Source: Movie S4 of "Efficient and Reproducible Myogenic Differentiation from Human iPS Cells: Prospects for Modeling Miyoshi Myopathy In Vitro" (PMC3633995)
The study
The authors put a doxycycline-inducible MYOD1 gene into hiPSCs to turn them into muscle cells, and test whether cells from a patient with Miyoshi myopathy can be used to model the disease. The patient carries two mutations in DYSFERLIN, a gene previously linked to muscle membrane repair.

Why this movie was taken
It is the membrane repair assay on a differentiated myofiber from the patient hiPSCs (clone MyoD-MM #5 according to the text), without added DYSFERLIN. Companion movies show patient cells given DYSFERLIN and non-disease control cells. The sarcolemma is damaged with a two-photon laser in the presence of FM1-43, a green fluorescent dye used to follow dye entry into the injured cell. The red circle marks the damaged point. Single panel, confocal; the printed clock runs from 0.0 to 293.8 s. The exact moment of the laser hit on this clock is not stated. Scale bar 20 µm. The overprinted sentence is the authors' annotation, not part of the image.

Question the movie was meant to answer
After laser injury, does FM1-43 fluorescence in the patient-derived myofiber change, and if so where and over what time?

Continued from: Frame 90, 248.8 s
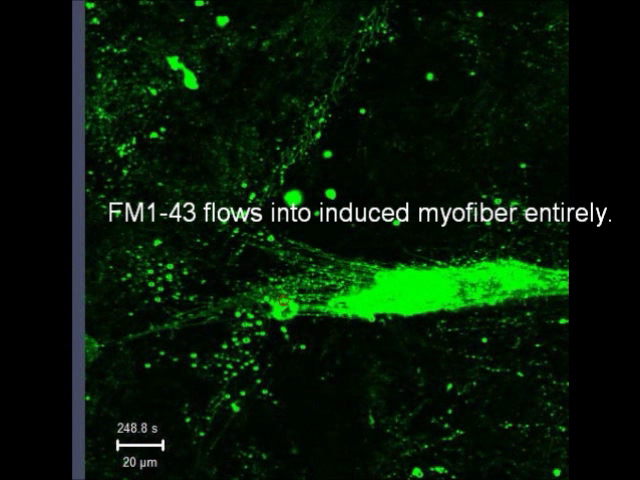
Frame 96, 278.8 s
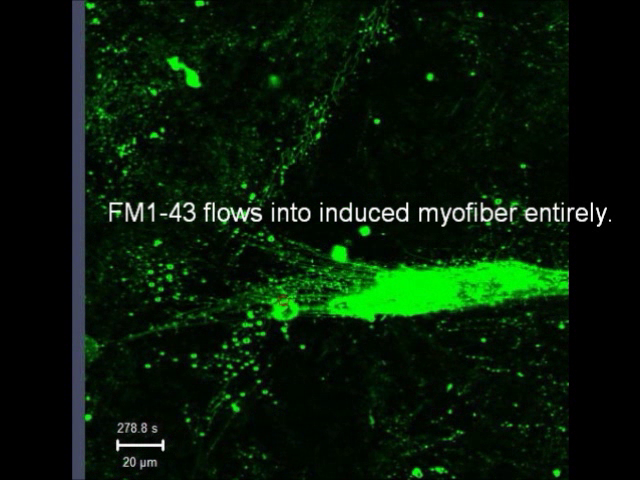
The myofiber remains at mechanical rest, and FM1-43 goes on filling its interior at least 270 s after the likely hit. The dense front holds within about 1 µm, but the part of the fiber nearest the edge of view brightened by about 7% over these 30 s and the dim gaps just beyond the front shrank and gained signal. The neighboring cells did not brighten this time, so this is lasting fill rather than a change of focus. Some gaps remain, possibly regions with little membrane such as nuclei or packed myofibrils. The supply could be a tear still open or dye moving out of the saturated zone.

The membrane-poor pocket at the wound end is outlined again and the tail bead has regained a clearer ring, which supports a sectioning effect rather than collapse of either.

The largest loose body drifted about 19 µm and then 13 µm, ending beside the upper retraction fibers near the wound end, while a smaller one nearly stopped. The flow is probably weakening or the debris settling. That body could falsely raise the signal measured there and is not evidence of a repair patch.

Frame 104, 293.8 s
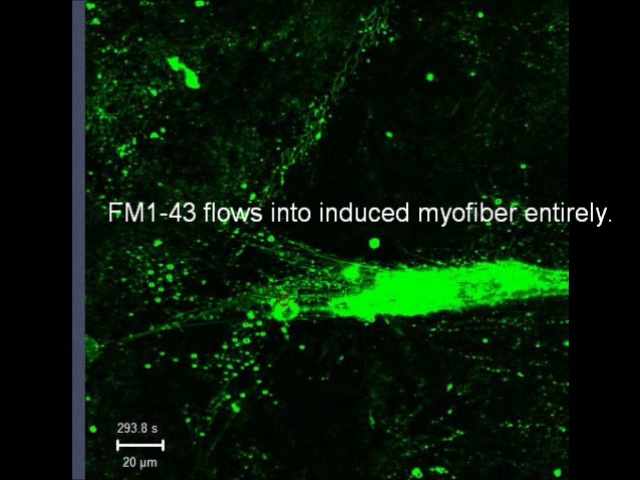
The myofiber ends the recording at mechanical rest but with FM1-43 staining still rising at the far end of its visible interior, by about 4% in this interval, at least 285 s after the likely hit. Neighboring cells rose almost as much, so this last step is weak evidence alone, but it continues the earlier trend. The dense front holds within about 1 µm, and some dim gaps persist just beyond it. The membrane-poor pocket is again obscured by streaks while the tail bead keeps its ring, probably another sectioning change.

The largest loose body drifted about 10 µm onto the upper retraction fibers and now looks dimmer and softer-edged, so it is probably passing out of focus rather than joining the fiber. Other bodies moved roughly 5–8 µm, including the one that had nearly stopped, so the earlier suggestion that flow was dying or debris settling looks premature.

Overall, recoil came mainly in the first 100 s, but dye kept spreading through the interior for the whole recording, well after the fiber stopped moving, and reached the edge of view. This fits poor repair without functional dysferlin, although saturation hides whether the tear ever resealed, and the cause needs the companion movies.

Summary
The sarcolemma keeps FM1-43 out of the cell, and the dye fluoresces when it inserts into membrane. A tear therefore exposes internal membranes to dye until the wound reseals. In healthy muscle, calcium entry triggers resealing, which dysferlin is known from other work to assist.

At 0.0 s this patient myofiber was only moderately stained, apart from bright patches along one edge. By 8.8 s intense staining filled the target, so the hit probably fell between these times. By 23.8 s dense staining spanned the fiber's width and the broad shoulder had withdrawn. The tail then detached and the fiber shortened, probably by calcium-driven contraction, slowing by about 100 s. From about 144 s the fiber was at rest and the edge of its dense zone crept only about 2–4 µm more, but the interior beyond kept brightening to the end, by about 40% near the edge of view, while neighboring cells rose only about 5%.

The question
FM1-43 fluorescence clearly rises. It starts at the target by 8.8 s, crosses the fiber by 23.8 s, and forms a dense zone about 50 µm long by 143.8 s. The next 50 µm fills more slowly, roughly doubling in signal between 38.8 and 293.8 s without a plateau until it nears saturation. Dim gaps remain, so "entirely" fits the extent better than the uniformity. Recoil accounts for much of the front's apparent advance between 23.8 and 68.8 s, but not for the later filling.

In the companion control, the burst at the target lost about half its excess within 15 s and the fiber's shaft stayed nearly level; in the DYSFERLIN-supplied fiber, strong staining stayed around the damaged end. In other work, dye entry halts quickly in wild-type fibers but not in dysferlin-deficient ones (PMC3362551), and enters patient fibroblasts continuously (PMC4639325). The contrast therefore supports poor repair linked to dysferlin loss, but with one fiber shown per condition. Dye already inside could also redistribute after resealing, and saturation hides further entry.

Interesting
1. The fiber recoiled after injury, its tail bead moving about 30 µm between 23.8 and 38.8 s. The movement is certain; calcium-driven contraction is likely, though weak adhesion could contribute. Calcium imaging, and injury with myosin inhibited, would test this. Because contraction might stretch the wound, or tail detachment open a second one, it could also affect repair.

2. The edge of the dense zone nearly stops while staining beyond it keeps rising and becomes dense farther along, leaving dim gaps between. Dye probably moves along connected internal membranes and bypasses membrane-poor regions such as nuclei. The pattern is clear; whether an open tear or captured dye feeds it is not. Unsaturated imaging, a nuclear stain, a membrane-independent soluble tracer, and a second dye added late would separate these.

3. The tail bead already had a dim core as a stretched spindle at 0.0 s. It rounded into a ring by 38.8 s at roughly constant volume and was still one at 293.8 s, linked by thin strands. It is probably a slack varicosity holding little internal membrane; later swelling is uncertain. Thin processes in the control movie also beaded over minutes, so beading may not need injury of that cell. Cytosolic fluorescent protein with photobleaching would test continuity with the fiber, and z-stacks with altered osmolarity would test swelling.

